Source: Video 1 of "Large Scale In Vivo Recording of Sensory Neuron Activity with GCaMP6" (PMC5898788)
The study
The authors image calcium in the cell bodies of many sensory neurons at once in the exposed L4 dorsal root ganglion (DRG) of living, anaesthetised adult mice, during electrical, thermal, mechanical and chemical stimulation.

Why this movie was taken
It is part of testing the method with a controlled input. C57BL/6J mice received GCaMP6s in sensory neurons by intrathecal AAV9 (green, brighter when calcium rises). A cuff electrode on the sciatic nerve of the same side delivered pulses at different frequencies and at two strengths: A-fibre strength (250 µs, 250 µA, meant for myelinated axons) and C-fibre strength (1 ms, 5 mA, meant for myelinated and unmyelinated axons). Single panel; the label at top right names the stimulus strength. Imaging used a 10x objective, probably confocal with an open pinhole (not stated for this movie). The printed clock runs from 00:31 to 13:31, read here as min:s; the frame interval is not stated. Scale bar 100 µm.

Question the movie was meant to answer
How does the GCaMP signal in DRG cell bodies relate to the strength and frequency of nerve stimulation?

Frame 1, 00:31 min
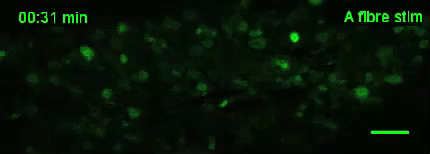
These are the cell bodies of sensory neurons in the L4 dorsal root ganglion. Each neuron is pseudounipolar: one stem axon splits at a T-junction into a branch to the periphery, here through the sciatic nerve, and a branch to the spinal cord. A spike started at the cuff travels toward the cord and can also invade the soma, where depolarisation opens voltage-gated calcium channels. The calcium that enters binds GCaMP6s, which brightens and then fades slowly, so closely spaced spikes should add up.

Stimulus strength sets which axons fire, because large myelinated fibres have lower electrical thresholds than thin unmyelinated C-fibres. Frequency sets how many spikes reach each soma, as long as conduction keeps up. The experiment varies both.

At this point the label names A-fibre strength, but the ganglion looks mostly quiet: many somata, roughly 20–40 µm across, are barely visible and only a scattered few are bright. The dim cells probably have low resting calcium, which leaves GCaMP6s largely unbound. The bright ones could be active, but uneven viral expression, depth or raised calcium in stressed cells would look the same. One frame cannot separate these, nor show whether pulses are arriving; changes within each cell will be the test.

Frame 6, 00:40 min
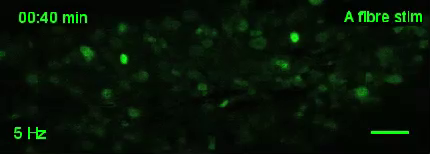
One small sensory neuron fires as the 5 Hz label appears, but this cannot yet be credited to the cuff. Its soma stays moderately dim and steady through the unstimulated seconds, then more than doubles in brightness at 00:40. Such a jump fits a short burst of spikes opening calcium channels in the soma. The first pulses of the train could have caused it, yet so could spontaneous firing; only a lasting or repeated response would separate them.

Spontaneous firing is plausible here, because another small soma near the upper edge of the ganglion also brightens briefly at 00:36, before any frequency label.

The soma that flashes at 00:40 is only about 20–25 µm across in this optical section, which suits a thin myelinated or unmyelinated neuron, though size alone does not settle that.

The other somata barely change. Many may not have been recruited, while others may fire but admit too little calcium per spike for GCaMP6s to report so early in the train. The cells that were already bright hold steady across the label's appearance, so their brightness is not yet explained by this train and more likely reflects high expression or raised resting calcium.

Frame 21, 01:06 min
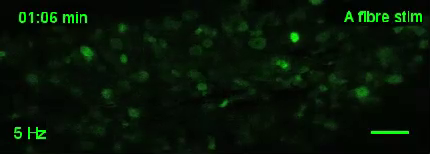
The 5 Hz train now drives a small group of sensory neurons together. A soma about 30 µm across, next to the cell that flashed earlier, brightens abruptly at 00:45, as does one nearer the middle of the ganglion and one of the persistently bright cells, with a few fainter responders. Two of them climb for several seconds and hold until 01:03; the already-bright responder instead peaks by 00:48 and sags while the train continues. All fall from 01:04 and are nearly dark by 01:06. Shared timing across separate cells points to a common drive from the cuff, and their size fits myelinated A-fibre neurons. The plateau probably means calcium entering with each spike balances its removal, and the sagging cell may be losing spikes.

The rapid shared fall suggests that pulses stopped between 01:03 and 01:04, although the 5 Hz label remains, and that pumps and buffers then cleared the calcium.

The small soma that flashed at 00:40 had already lost most of its signal by 00:42, before any other neuron rose, and it stays near baseline through the train. Its flash was therefore probably spontaneous. Most other somata stay unchanged.

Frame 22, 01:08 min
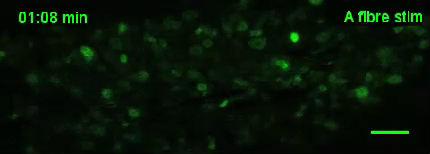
The ganglion is back at rest. The 5 Hz label disappears by 01:08, a few seconds after the driven neurons began to dim at 01:04, so the label outlasts the pulses slightly. Those neurons had nearly finished dimming by 01:06 and show no further clear change. Most of their calcium decline was therefore over within a few seconds of the train, as expected if entry stops with the spikes while pumps, mitochondria and buffers lower free calcium and GCaMP6s releases its own. No neuron visibly rebounds or keeps firing strongly enough to raise its signal.

The few brightest somata stay bright with no train running. One of them did respond above its bright resting level during the train, so a bright resting signal does not mark an unresponsive cell. High expression or raised resting calcium probably sets that level, though ongoing spontaneous firing is still possible. This quiet interval gives a baseline against which the next train can be judged.

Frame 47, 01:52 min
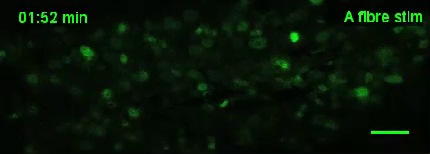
The sensory neurons stay at rest for these 44 seconds, with no frequency label shown and no soma making a clear, lasting change. The neurons driven by the 5 Hz train remain dim, so their calcium entry depended on the stimulation and did not start lasting firing of their own. In other in vivo GCaMP imaging of mouse DRG, neurons were likewise silent after a saline injection (PMC5106201), though single spikes or brief flashes could go undetected here.

The brightest somata also hold nearly steady, which makes bursts of spontaneous firing a poor explanation for them. High expression or steadily raised calcium remains more likely. One soma cut by the edge of the view brightens and dims irregularly, probably because slight tissue movement shifts it in and out of view.

Neither small soma that flashed before the train, at 00:36 and 00:40, fires again here. Any spontaneous activity in these cells is therefore sparse, with silent gaps of more than 40 s.

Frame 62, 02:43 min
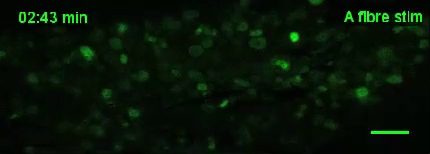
The 20 Hz train drives a much larger calcium response than the 5 Hz train did. The ganglion is still at rest at 02:19, when the label appears, yet by 02:21 about twenty neurons have brightened together, many with somata about 30–40 µm across, as expected for myelinated A-fibre neurons. An elongated structure that looks like an axon brightens with them. They gain roughly half of their rise within about 2 s, then creep upward until 02:38.

The label still names A-fibre strength, so the cuff should excite roughly the same axons as before. The extra responders therefore probably fired at 5 Hz too, but cleared the calcium from each spike before enough accumulated to detect. In other work, GCaMP6s in large DRG neurons mostly missed fewer than five spikes and became reliable in every cell tested only by 20 Hz (PMC6709205). At 20 Hz, spikes arrive every 50 ms and their calcium adds up.

Two of the three clearest 5 Hz responders break this rule. The one near the middle of the ganglion rises far less than before, and the persistently bright one rises at first, then sags during the train, so spikes probably fail to invade some somata at this rate.

The responders lose most of their signal by 02:40 and are nearly dark by 02:43, so the pulses probably stopped just after 02:38.

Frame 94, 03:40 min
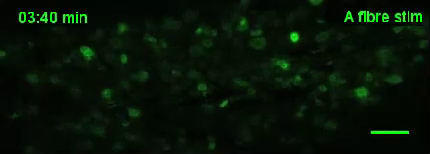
The ganglion rests after the 20 Hz train, and almost all the evoked calcium had already gone by 02:43: the small remainder then fades to the pre-train level without a clear slow phase. Pumps and buffers therefore dealt with this load in a few seconds. None of the driven neurons visibly starts firing again on its own.

One small soma, about 25 µm across, near the upper edge of the ganglion does become active, with no frequency label shown. It brightens briefly at 03:20–03:25, then roughly doubles at 03:33 and stays raised to 03:40. Its neighbours do not change, so this is probably spontaneous firing; a shift in depth should have affected them too. It is the same neuron that brightened briefly at 00:36, and not the one that flashed at 00:40, so at least two small neurons in this ganglion seem to fire without a train. Such firing may be ordinary background, or may come from exposing the ganglion.

The persistently bright somata hold nearly steady.

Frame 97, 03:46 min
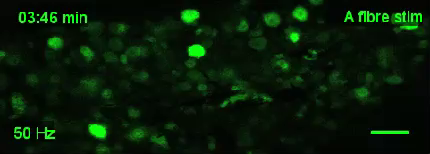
The 50 Hz train drives many large sensory neurons across the ganglion to load calcium together, but one drops out. The somata are still at rest at 03:41, when the label appears; by 03:44 many have brightened, and most of the rise is complete within about 3 s. Three somata about 40 µm across become uniformly bright, and the axon-like structure that responded at 20 Hz lights up again. With pulses only 20 ms apart, each spike probably adds calcium well before the previous load is cleared, so most responders exceed their 20 Hz level.

The neuron that gave the largest response at 20 Hz and led at 5 Hz is the exception: it now rises only slightly, while its neighbours load heavily. Its cuff threshold should not have changed, so spikes probably fail to follow 50 Hz along its axon or to invade its soma. In other work, repetitive 50 Hz stimulation could block thin myelinated axons (PMC11284050), whereas many large DRG neurons respond well above this rate (PMC6709205).

Most persistently bright small somata show no clear increase; one near the upper edge brightens modestly, as does tissue just beside it, so a neighbouring neuron may contribute.

Because the other neurons were still quiet at 03:41, the lone brightening at 03:33 is unlikely to have been an early response to this train.

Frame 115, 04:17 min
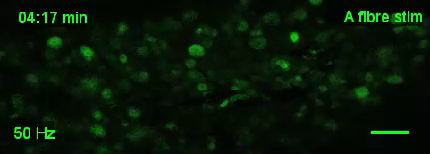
The 50 Hz train holds most driven neurons at high calcium until about 04:08, then they recover at different rates. Spikes evidently kept reaching many somata for over 20 s, though saturation could hide a partial decline in the brightest. The neuron that led at 20 Hz stays weak: it rises briefly around 03:54, then fades while the pulses continue, as expected if spikes fail to invade its soma at this rate.

Other neurons load late. One large neuron near the middle of the ganglion, which responded promptly at 20 Hz, barely responds at first, brightens from 03:57 to 04:07, and falls with the others by 04:10. Its spikes probably began invading the soma more reliably; its darker centre at peak fits GCaMP6s largely excluded from the nucleus. A small soma about 20 µm across, beside one of the three brightest cells, climbs steadily throughout the train.

The shared fall at 04:10 suggests that pulses stopped just after 04:08. Of the three brightest somata, one is mostly dark by 04:12, one is falling, and the third stays near saturation until 04:13. The late ones probably carry more calcium, enough to keep GCaMP6s saturated at first. The small late riser dims only partly and remains raised at 04:17, so it clears slowly or keeps firing.

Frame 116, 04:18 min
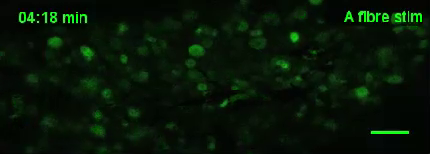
The driven neurons are now in the slow phase of recovery from the 50 Hz train. The frequency label disappears at 04:18 without any abrupt change in their signal, so calcium entry had already ended. This supports the earlier reading that the pulses stopped shortly before 04:10.

Over this one second most somata change little, but the slowest ones keep falling. The large neuron near the middle of the ganglion that was last to leave saturation loses about a fifth of its remaining rise and still stands out from its neighbours. A steady fall of this kind fits calcium being pumped out, or released by mitochondria, after a heavy load, along with slow unbinding from GCaMP6s. Continued firing in that cell is less likely.

The small soma that loaded gradually during the train does not fall, so it could still be firing.

The soma that appears where the label had been was only hidden by the text, so it is not a new response. A longer quiet interval is needed to show whether the late responders return fully to baseline.

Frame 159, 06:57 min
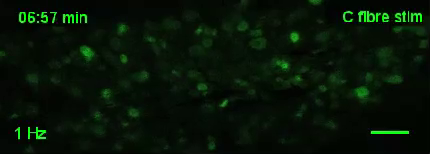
Most neurons driven at 50 Hz finish clearing their calcium, but one small neuron does not. Most of the remaining signal goes by 04:31, including that of the large neuron near the middle of the ganglion. The elongated, axon-like structure fades with it; the bright spot at one end was there before and never responded, so it is probably a separate cell. By about 04:55 the large responders are close to rest and stay there to 05:22, which favours slow clearance of a heavy load over continued firing.

The small soma that loaded gradually during the train stays at roughly two-thirds of its peak rise to 05:22, over a minute after the pulses, and is still above its old level when the clock resumes at 06:46. It probably keeps firing after the train, though damage or failing calcium removal would look similar.

From 06:55 the labels name C-fibre strength at 1 Hz. The stronger, longer pulses should now recruit unmyelinated axons while still exciting A-fibres. No soma clearly brightens by 06:57. The train may have only just begun, or calcium from each spike may be largely cleared before the next. Activity between 05:22 and 06:46 is not shown.

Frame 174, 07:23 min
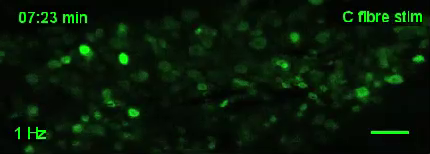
Stimulation at C-fibre strength now recruits a different population, mostly small sensory neurons, even at 1 Hz. The ganglion is still quiet at 07:02; at 07:04 one soma about 20–25 µm across brightens sharply. It is the neuron that flashed at 00:40 and then ignored all three A-fibre trains, so it probably has a high-threshold, unmyelinated axon, and its first flash was probably spontaneous. Others, mostly about 20–30 µm, join and climb, most of the way by 07:15–07:18 and a little further to 07:23. Their size and need for stronger pulses fit C-fibre neurons, with some Aδ cells possible.

One pulse per second suffices probably because small DRG neurons have broader spikes and larger, slower calcium transients than large ones, as known from other work (PMC6709205). The gradual climb suggests incomplete clearance between pulses. The large A-fibre neurons driven at 20 and 50 Hz show no comparable rise; if they fire, 1 Hz probably lets them clear each load.

Some already-bright somata increase strongly, so their resting brightness did not mean they were unresponsive; the A-fibre pulses probably failed to recruit them. A slight focal shift may contribute, since a few cells sharpen or dim.

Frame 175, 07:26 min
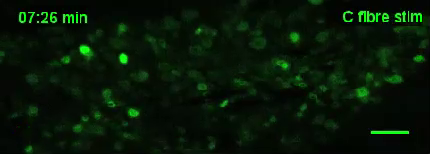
The recruited sensory neurons begin to clear calcium as the 1 Hz train at C-fibre strength ends. The frequency label is gone by 07:26, and several small somata in separate parts of the ganglion have dimmed since 07:23, including a few in the cluster of small cells and one near the ganglion's edge. Unlike after 5 Hz at A-fibre strength, the fall is only partial, and many responders still stand above their earlier resting level. The pulses therefore probably stopped only a second or two earlier, or these neurons clear their load slowly; the exact stop time is not shown.

The decline is uneven. The two brightest somata stay near display saturation, which could hide a fall. One soma fades almost completely beside a small neighbour that dims only slightly. This could reflect different calcium loads or removal rates, but the faded cell also changes outline, so a slight focal shift may contribute.

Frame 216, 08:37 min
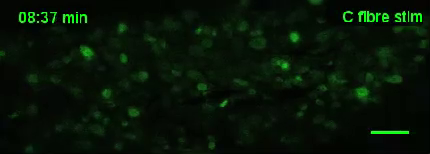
The small neurons recruited at C-fibre strength clear most of their remaining calcium within about 11 s of the label disappearing. By 07:37 the two brightest somata have dropped well below display saturation, and many of the smaller responders have faded. A small residue in some cells, including a ring-shaped soma, is gone by about 08:00, after which most cells hold level to 08:37.

One of the two brightest neurons does not stay silent. It is the neuron that flashed at 00:40, and it brightens abruptly at 07:47, flickers back toward rest by 07:52, and fires again at 08:08–08:11, while its neighbours do not change. With no frequency label shown and a sharp onset each time, these look like repeated short bursts. Because this neuron also flashed before any C-fibre train, it is probably spontaneously active; whether the 1 Hz train made it fire more is unclear. Sustained firing in the other cells is unlikely.

The other bright neuron settles at a moderate, steady level, as do several persistently bright somata, consistent with high GCaMP6s expression or raised resting calcium. The small soma left raised after the 50 Hz train has now also fallen close to its neighbours' level.

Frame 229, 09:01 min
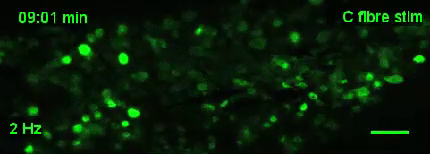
Doubling the C-fibre-strength rate to 2 Hz loads small sensory neurons faster and recruits more of them than 1 Hz did. Several brighten at 08:39, when the label appears. About two-thirds of the rise is complete by 08:45, some 6 s later, against about 10 s before, and it then creeps up to 08:59. Roughly sixty somata, mostly about 20–30 µm across, are clearly raised, about twice as many as at 1 Hz. With only 500 ms between pulses, less calcium is probably cleared before the next spike, so removal balances entry at a higher level, although saturation hides the brightest peaks.

Some larger neurons also rise faintly. They include the same somata that responded to the A-fibre trains, so these stronger pulses do excite A-fibres as well, and 2 Hz gives them only a small load.

By 09:01 the larger cells and one elongated bright soma have dropped, while many small responders remain bright. The pulses probably stopped between 08:59 and 09:01, with small neurons clearing their heavier load more slowly; failing spike invasion in the dimmed cells is an alternative.

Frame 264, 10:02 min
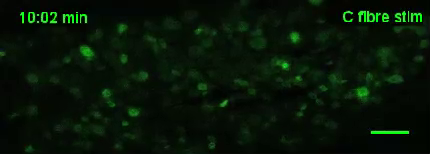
The small sensory neurons recruited by the 2 Hz train clear their calcium and return to rest. The frequency label is gone by 09:04, when the typical responder has already lost two-thirds of its rise, and the three brightest somata in one group are well below display saturation by 09:11. A slower decline follows to about 09:20, after which nearly all hold level to 10:02. Pumps and buffers probably account for the fast fall, with mitochondrial release and slow unbinding from GCaMP6s adding the tail. This recovery supports the view that the signal at 09:01 was leftover load.

The responders settle at different levels: some nearly vanish, while one of the brightest stays moderately bright and steady, as after 1 Hz, consistent with uneven expression or resting calcium. The neuron that burst repeatedly after the 1 Hz train stays silent here although 2 Hz loaded it more heavily, so its bursts are not a fixed consequence of stimulation and look more like sporadic spontaneous firing. One soma cut by the edge of the view brightens, but it has fluctuated throughout. The neurons thus have a stable baseline for the next train.

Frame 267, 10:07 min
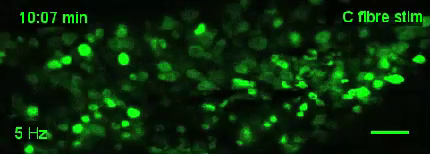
Raising the C-fibre-strength rate to 5 Hz drives the broadest calcium response so far. Most somata are at rest at 10:02, yet by 10:04 dozens have brightened together, and by 10:07 more than a hundred across the ganglion are raised and have made most of their rise. The brightest reach display saturation, while others still gain signal. With pulses 200 ms apart, less calcium is probably cleared between spikes than at 2 Hz.

Small neurons dominate, but many somata about 30–40 µm across also rise, more faintly. Some are the large neurons that the A-fibre trains drove. At this same frequency, A-fibre strength raised only a handful of cells, so strength clearly matters here. The stronger pulses probably recruit C-fibres plus higher-threshold Aδ axons, though repeated spikes per pulse or out-of-focus light from bright neighbours could contribute to the rise in large cells.

One persistently bright soma near the upper edge barely changes, which argues against general brightening, and the ganglion does not shift appreciably as the train starts, so movement cannot account for the response.

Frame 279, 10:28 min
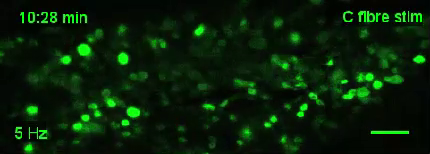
The 5 Hz train at C-fibre strength keeps the sensory neurons loaded with calcium until about 10:23, then two groups separate. For nearly 20 s after the initial rise, most somata, large and small, hold nearly level, so spikes probably kept invading them without obvious collective failure, although saturation could hide a decline in the brightest.

The larger, fainter somata, including those driven at A-fibre strength, start to fall at 10:25 and have almost vanished by 10:28, and the elongated bright neuron has dropped steeply, as it did after 2 Hz. Many small round somata stay near saturation beside them. The simultaneous fall suggests that the pulses stopped between 10:23 and 10:25, with the label lagging. Small neurons probably carry more calcium per spike, clear it more slowly, or both; in other work, too, small DRG neurons have larger and slower calcium transients than large ones (PMC6709205). Since the larger somata dim while bright neighbours persist, their earlier rise was not mainly out-of-focus light.

One small soma near the lower edge joins late: it is almost dark for the first 12 s, jumps at 10:16, stays high, and falls with the others from 10:25. That shared ending points to stimulus drive, probably with spikes beginning to invade its soma partway through the train.

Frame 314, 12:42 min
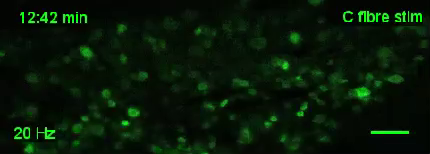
The small neurons take longer to clear the 5 Hz load, and a few stay active after it. At 10:39 several of the brightest are still near display saturation, about 15 s after the pulses probably stopped, although the typical responder has already lost most of its rise. Most have fallen by 10:49, with a slower tail beyond 11:09 in some. Mitochondria that took up calcium during the train and release it afterward could prolong this recovery.

The neuron that flashed at 00:40 and burst after the 1 Hz train fires again: it fades by 10:52, brightens from 10:58, peaks near saturation at 11:03–11:05, and is back near rest by 12:30. Recurrence in this one cell points to spontaneous firing, perhaps promoted by the train. A second small soma in the cluster toward the far end brightens repeatedly but more weakly, at about 10:41, 11:03 and 12:35. It had been steady before the C-fibre trains, so after-discharge is plausible there.

By 12:42, as the 20 Hz label appears, several small somata near the lower edge and elsewhere have risen modestly. Most strong 5 Hz responders remain low. The train has probably only just begun, so this does not show that C-fibre neurons fail at 20 Hz.

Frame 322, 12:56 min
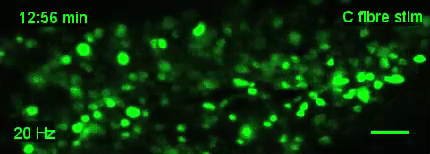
The 20 Hz train at C-fibre strength drives large and small sensory neurons together, giving the strongest response so far. Most somata are dim at 12:42, but by 12:44 well over a hundred have brightened. That is only slightly more cells than at 5 Hz, but with a much higher signal, and saturation hides many peaks. The larger cells include those driven by the A-fibre trains. Among them is the neuron that led at 20 Hz but hardly responded at 50 Hz: it now responds strongly again, so its dropout was probably a frequency limit and not lasting damage.

By 12:54 many larger somata are falling, and by 12:56 most are faint while small neighbours stay near saturation. The pulses probably stopped between 12:52 and 12:54, after only about 10 s, roughly half the length of the earlier C-fibre trains. The dense group at the far end now separates into individual small cells as the larger neurons and the haze between them fade.

The small neurons clearly load calcium, so the weak signal at 12:42 was only the onset. Their sustained brightness does not prove they followed every pulse: in other work, 10–50 Hz nerve stimulation progressively slowed and blocked C-fibres, whereas 5 Hz did not (PMC11284050), and slow clearance could hide missed spikes.

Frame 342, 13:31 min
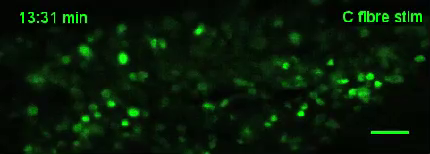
The small neurons are still clearing calcium when the movie ends, some 35 s after the 20 Hz pulses probably stopped. The label is gone by 12:57; the elongated neuron at the far end and the large somata in its cluster have dropped steeply by 13:02. Many small somata instead leave saturation gradually between 13:08 and 13:26, and several remain bright at 13:31.

Recovery is slower than after 5 Hz, although this train was only about half as long, so it probably reflects a heavier load, with mitochondria releasing stored calcium. Slowed pumps could also contribute. Even if C-fibres missed some pulses, spike invasion was probably not abolished. Recovery differs even between neighbours: in one touching pair, one soma fades well before the other. The small soma in the cluster that was intermittently active after 5 Hz rises slightly again at about 13:05 and 13:21, which fits weak after-discharge; no other soma clearly rebrightens.

Across the movie, stimulus strength largely selects which neurons respond, while frequency sets how much calcium accumulates in most of them. At 50 Hz one leading neuron dropped out, so higher frequency does not raise every cell. Somatic GCaMP6s brightness therefore reports recruitment, spike invasion and load, not a spike count comparable between cell types.

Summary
Spikes started at the sciatic cuff invade sensory neuron somata and open calcium channels. GCaMP6s reports the balance between that entry and removal by pumps, buffers and mitochondria.

At A-fibre strength, 5 Hz raised calcium in only a few neurons (00:45–01:03). At 20 Hz about twenty responded (02:21–02:38), and at 50 Hz many large somata loaded strongly (03:44–04:08), but the neuron that led at 5 and 20 Hz hardly responded. Most signal cleared within seconds, more slowly after 50 Hz.

At C-fibre strength, even 1 Hz brightened mostly small neurons, probably C-fibre cells (07:04–07:23). The 2 Hz train loaded them faster and raised about twice as many (08:39–08:59). At 5 Hz more than a hundred responded, including larger cells (10:04–10:23), and 20 Hz gave a far brighter response in slightly more cells (12:44–12:52).

After the stronger C-fibre trains, larger somata dimmed first while small ones cleared slowly. Several small neurons remained bright at 13:31, so the ganglion had not returned to rest.

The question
The movie answers this partly. Strength changes which neurons respond: at 5 Hz, A-fibre strength raised a handful (00:45–01:03), but C-fibre strength raised over a hundred, mostly small (10:04–10:23). Within each strength, higher frequency gave larger, broader responses across the population (5, 20 and 50 Hz at A; 1, 2, 5 and 20 Hz at C). Quiet baselines at 02:19, 06:57 and 10:02 support stimulus drive. Single cells need not follow: none of the three clearest 5 Hz responders gave its best response at 50 Hz.

The movie does not establish a quantitative relation. Saturation hides peaks, only 5 and 20 Hz are shared, C trains always followed A trains, the last train was about half as long as the other C trains, and spikes were not recorded. Soma size only suggests fibre type, and an undetected response does not mean no spikes.

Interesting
One large neuron led at 5 and 20 Hz, almost dropped out at 50 Hz while its neighbours loaded heavily (03:44–04:08), then responded strongly to 20 Hz at C-fibre strength (12:44). Others joined trains late (03:57–04:07, 10:16). I am confident of the pattern; spike failure along the axon or at the soma is the likely cause. Recording the soma and dorsal root together would show where spikes stop.

Small neurons kept calcium high long after larger neighbours dimmed (10:28, 12:56–13:31). They may admit more calcium per spike, remove it more slowly or release it from mitochondria. I am confident of the difference, but not of its cause. Matching peak loads in identified cell types, then blocking mitochondrial uptake or plasma-membrane pumps, would separate these.

A few small neurons fired without a train. One, recruited only at C-fibre strength, flashed at 00:40 and burst at 07:47, 08:08 and 10:58–11:09; another near the upper edge fired at 00:36, 03:20 and 03:33. Both began before any train had acted, so they are probably spontaneously active. A third became active only after C-fibre trains, and a fourth small soma stayed raised for over a minute after 50 Hz (04:10–05:22), which could be after-discharge; confidence is moderate. Soma recording, with a calcium-insensitive reference fluorophore, would test this.

One small, very bright soma near the upper edge fades through the movie, with a clear step as the 50 Hz train ends (04:08–04:13). Its resting calcium may have fallen, but bleaching or focal drift is at least as likely, since a nearby edge soma also fades.

